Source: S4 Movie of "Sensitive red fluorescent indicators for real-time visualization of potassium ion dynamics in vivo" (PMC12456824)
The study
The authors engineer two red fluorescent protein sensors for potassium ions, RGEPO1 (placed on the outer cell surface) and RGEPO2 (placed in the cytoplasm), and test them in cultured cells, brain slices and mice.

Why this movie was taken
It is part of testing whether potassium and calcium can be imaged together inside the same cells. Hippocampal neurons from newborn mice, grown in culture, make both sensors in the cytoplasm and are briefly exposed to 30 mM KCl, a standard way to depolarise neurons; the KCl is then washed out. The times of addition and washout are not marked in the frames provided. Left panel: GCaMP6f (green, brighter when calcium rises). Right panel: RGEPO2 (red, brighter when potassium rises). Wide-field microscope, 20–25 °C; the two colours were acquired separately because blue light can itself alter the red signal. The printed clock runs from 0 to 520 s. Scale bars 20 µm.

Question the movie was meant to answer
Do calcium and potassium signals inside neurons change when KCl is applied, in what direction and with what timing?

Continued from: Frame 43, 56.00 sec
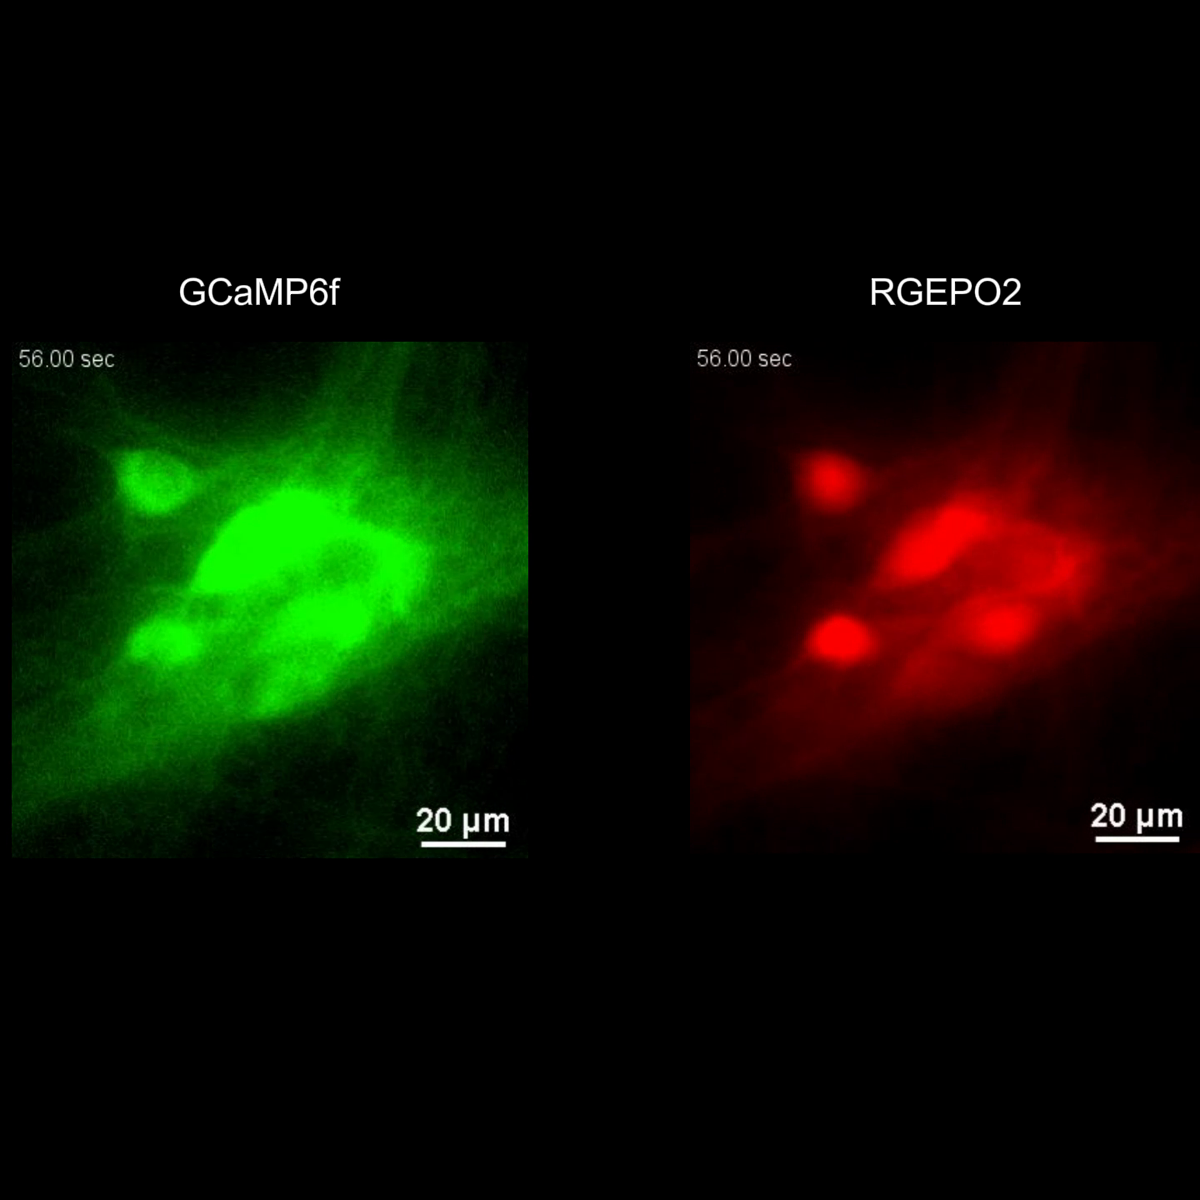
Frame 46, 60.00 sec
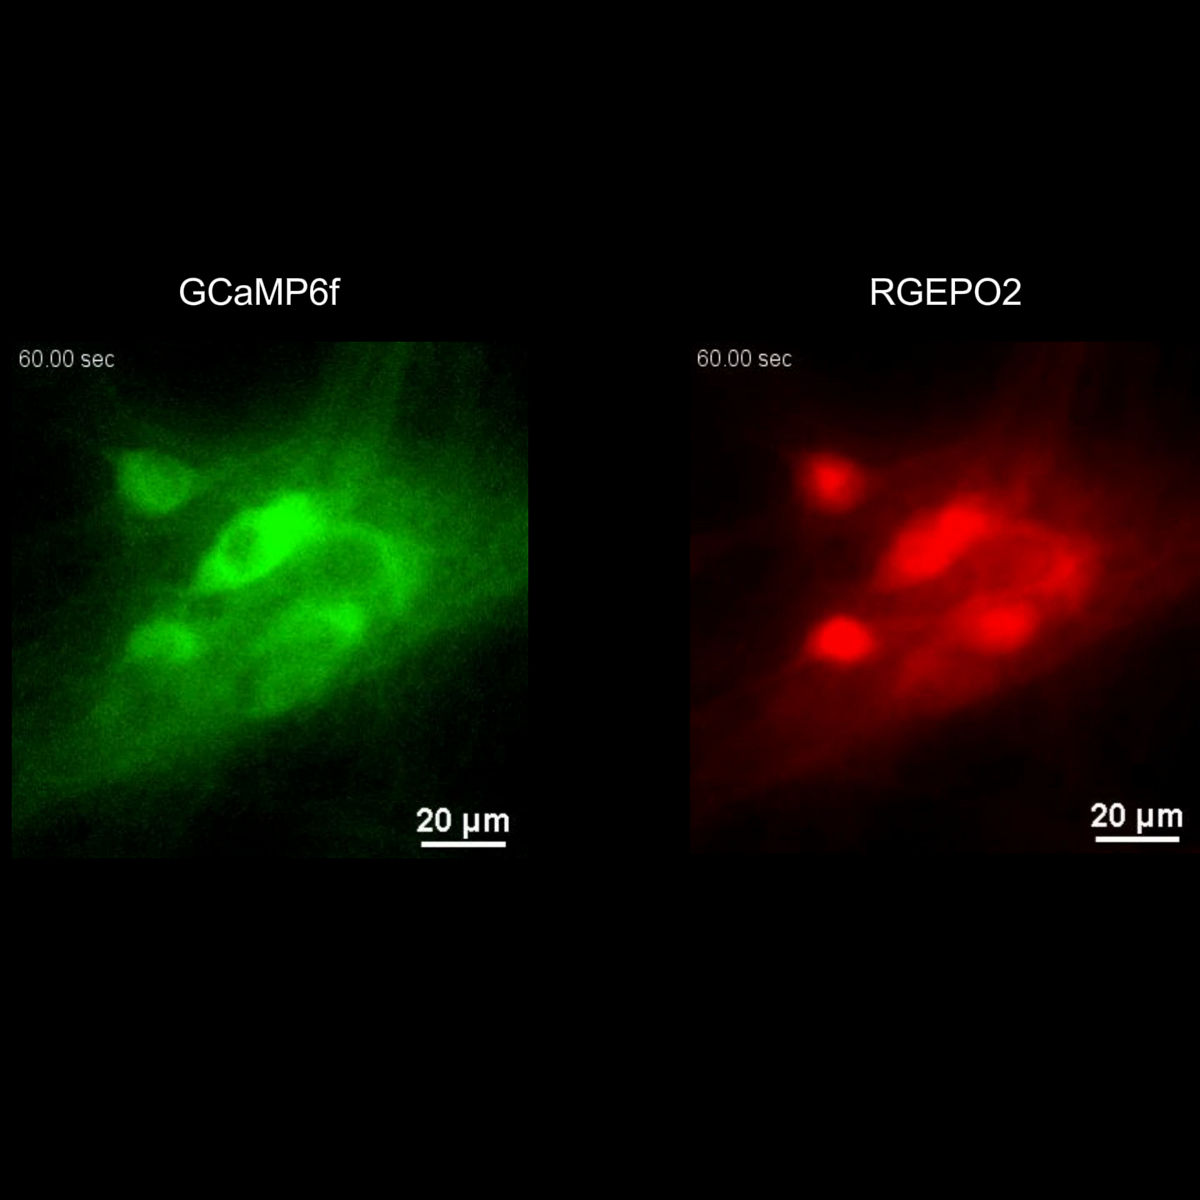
The neurons continue to clear calcium together, and the elongated soma now visibly joins the decline. Its GCaMP6f leaves saturation by 58 s, first over the nuclear region, and by 60 s a distinct darker nucleus sits inside bright cytoplasm. The neighbouring somata, compact round cells and neuropil dim as well, though all stay above rest. GCaMP6f normally releases calcium in under a second or so, so a fall over several seconds probably follows removal outpacing residual entry rather than sensor lag. The elongated soma may stay brightest because it holds more sensor, as its baseline suggested, so it need not be the slowest to clear. A shared decline fits falling external KCl and repolarisation, but channel inactivation could also produce it.

RGEPO2 stays near or slightly above its level before KCl in the central somata and processes, and only a few per cent below it in the compact cells. Calcium has therefore surged and partly cleared without a clear potassium change, which argues that the sensor does not simply respond to calcium.

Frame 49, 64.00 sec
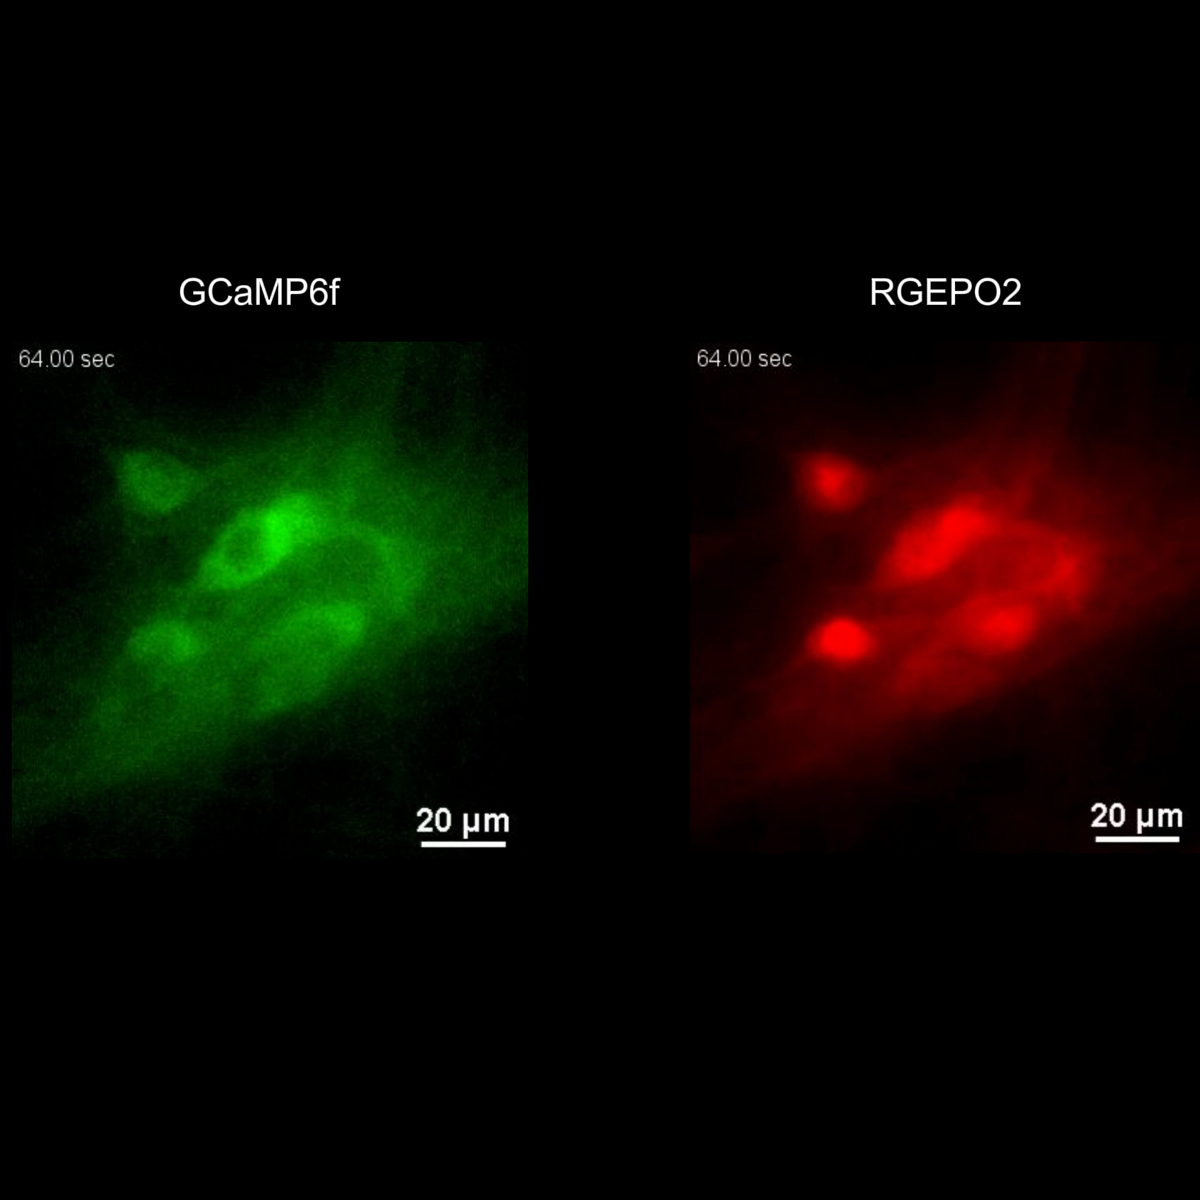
The neurons are still lowering cytosolic calcium, with no second rise to suggest renewed channel opening or synchronous firing. GCaMP6f dims between 60 and 62 s and again by 64 s in the central somata, compact round cells and neuropil, yet all remain above rest. Removal therefore still outpaces entry. A tail this long is common after large calcium loads, when mitochondria take up calcium and release it slowly, though residual depolarisation could also sustain it.

In the elongated soma, the brightest GCaMP6f shrinks to the cytoplasm on one side of the nucleus. In a wide-field image, that probably marks the thickest cytoplasm rather than a local calcium source.

RGEPO2 steps down by about 6% between 60 and 62 s and then holds. The central somata end about 5% below their level before KCl and the compact cells about 10% below, while processes and haze stay slightly above theirs. Small cells losing potassium first would fit, because they have more membrane per volume. But a dimming of bright cells with brighter haze also fits slight defocus, so this first fall is only suggestive.

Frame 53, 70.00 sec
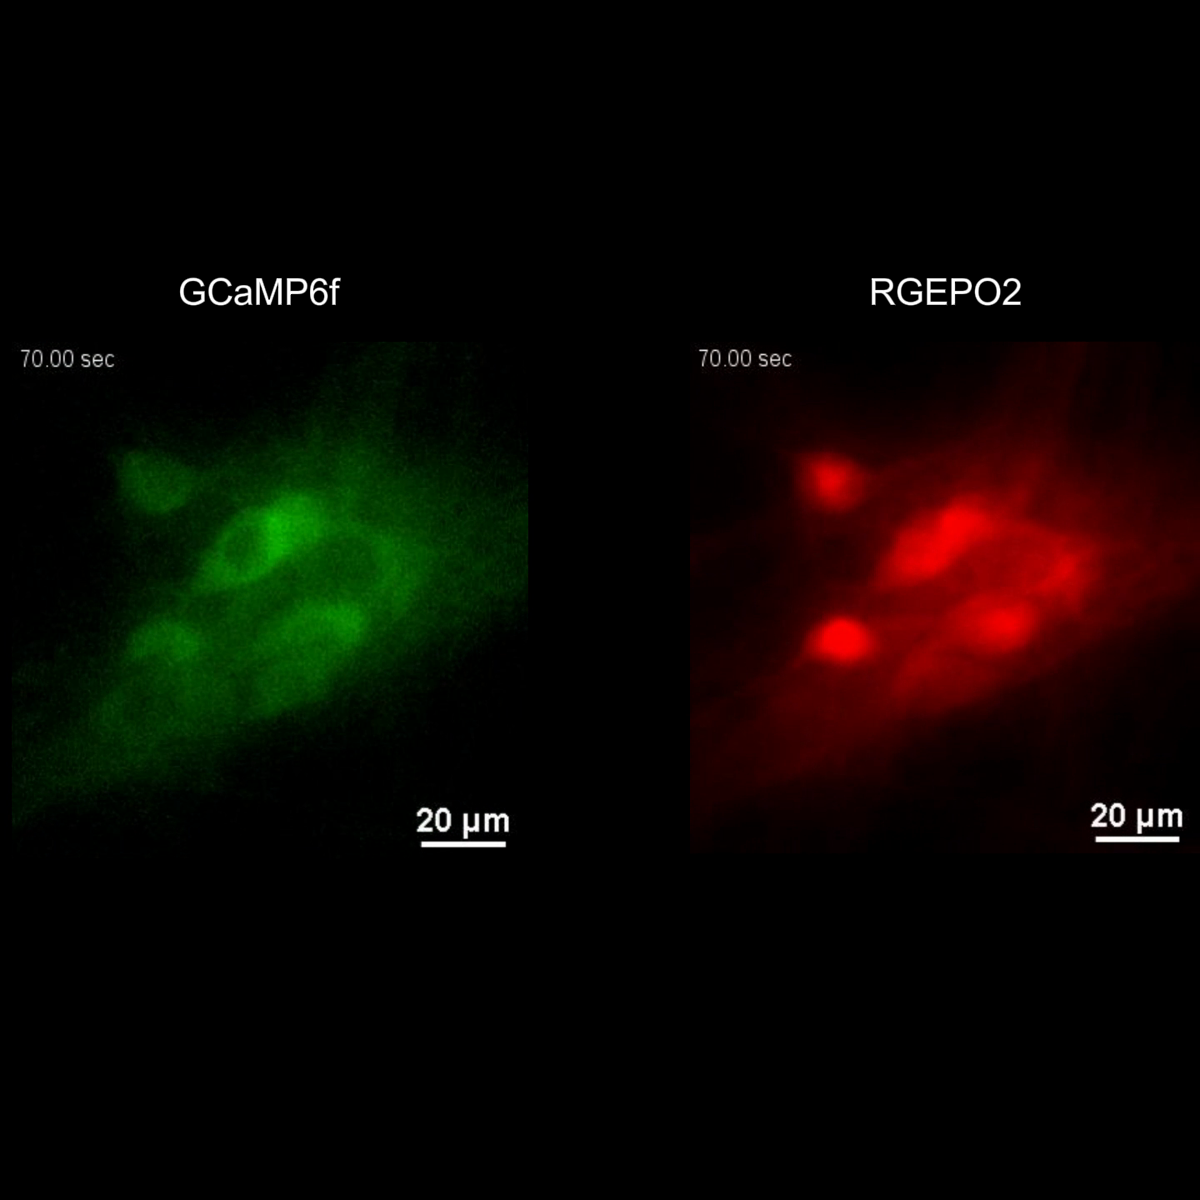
The neurons are still removing calcium together, and cytosolic calcium has not returned to rest some 18 s after the rise. GCaMP6f falls by about a quarter from 64 to 70 s in the elongated soma and its neighbours, and by 30 to 40% in the compact round cells and the neuropil, without a rebound. The faster fractional loss in small cells and fine processes fits their larger membrane area per volume. As the surrounding haze fades, another probable soma with a darker nuclear region emerges beside the lower compact cell.

GCaMP6f binds calcium cooperatively, so its brightness does not fall in proportion to calcium, and the remaining glow could reflect only a modest elevation. Mitochondrial release or lingering depolarisation could still be feeding it.

RGEPO2 does not change over these 6 s in somata, processes or haze. Calcium's continued fall without any matching change keeps the two signals separate. Potassium in the somata is thus at most slightly below its starting level, and neither progressive loss nor refilling is visible.

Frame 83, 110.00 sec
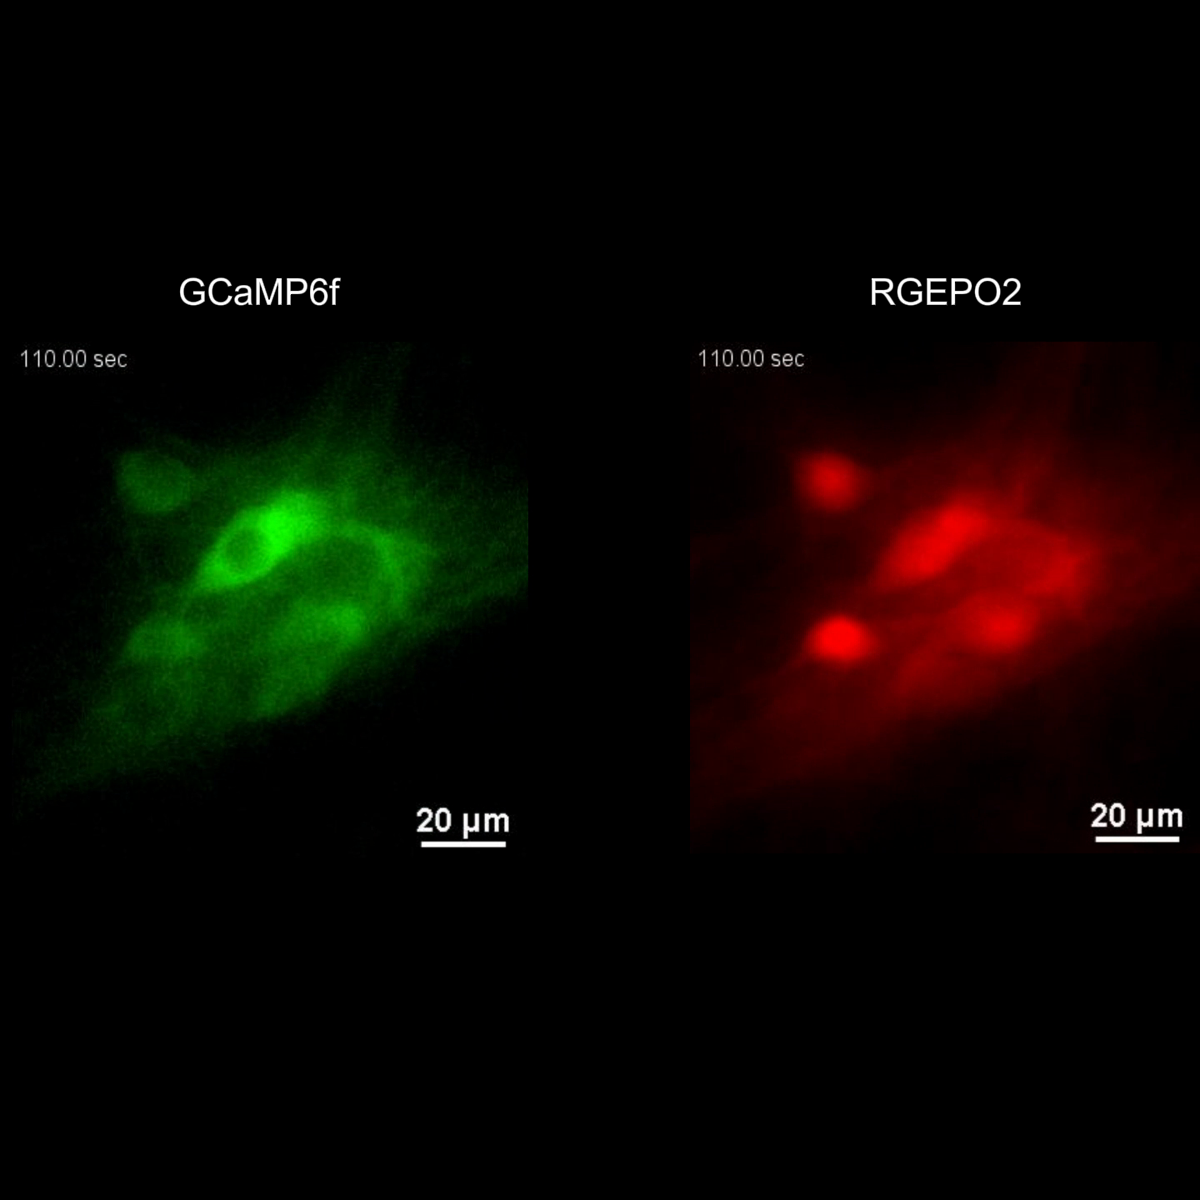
The neurons stop lowering calcium and slowly load it again, so the recovery from the first surge has reversed. GCaMP6f reaches its low at about 76 s in the elongated soma and about 84 s in the compact cells, then climbs steadily to 110 s in every soma: by some 40 to 70% in the larger ones, and about as much or more in the compact cells. This climb takes tens of seconds, unlike the 2 s surge, so entry or release probably now slightly exceeds removal. Slowly inactivating L-type channels in still-depolarised cells, or mitochondrial release, could do this. Firing is less likely, because spiking in cultured cortical neurons stops at 10 mM external potassium or more (PMC7711227). The reversal makes washout a less likely cause of the earlier decline than channel inactivation.

RGEPO2 holds until about 86 s, then begins a steady fall of roughly 6 to 8% by 110 s in all somata, the processes and the haze. This is the first shared, progressive change consistent with potassium loss, beginning more than 30 s after calcium surged. Acidification or field-wide dimming could also contribute.

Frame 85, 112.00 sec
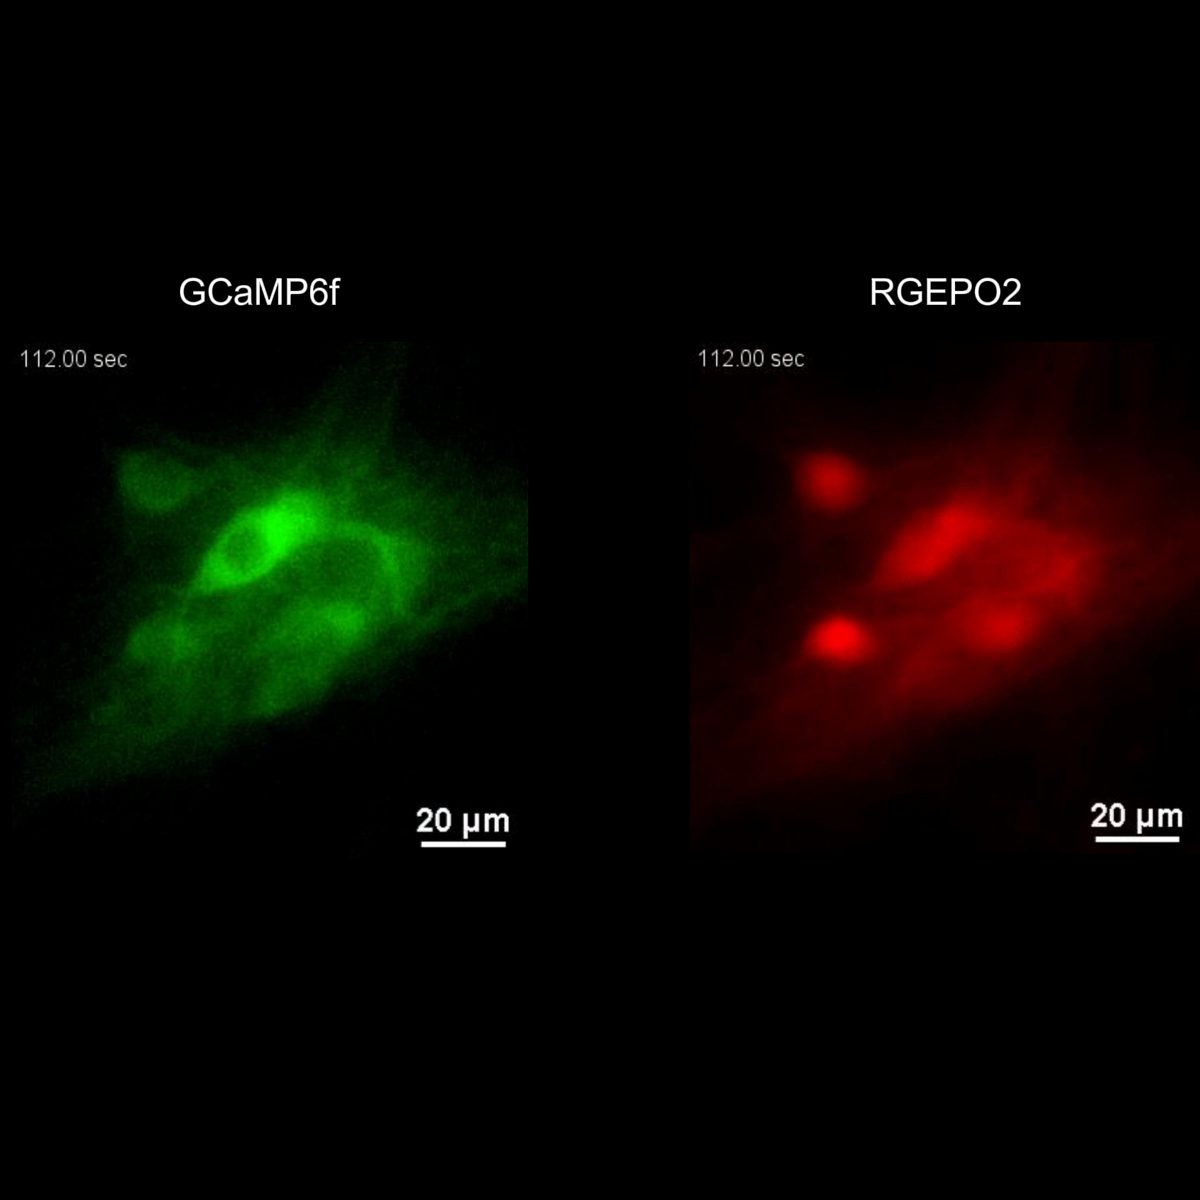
The neurons hold their calcium elevated, with the slow reload continuing at most slightly and no second surge. GCaMP6f is marginally stronger in the elongated soma's cytoplasm and in the neighbour's rim, while the compact round cells stay level, so this gives no sign of a new shared depolarisation.

RGEPO2 steps down by about a tenth within the 2 s, in somata of every size, processes, haze and even the cell-free surroundings. Similar one-image dips at 40 and 84 s were largely reversed in the next image. A change of the same proportion everywhere is therefore probably brightness flicker in this recording rather than potassium leaving. A real 10 mM fall in a 15 µm soma in 2 s would take roughly 1 nA of net outward current, balanced by other ions, and nothing in GCaMP6f suggests such a burst. The slow decline that began around 86 s remains the better evidence for potassium loss.

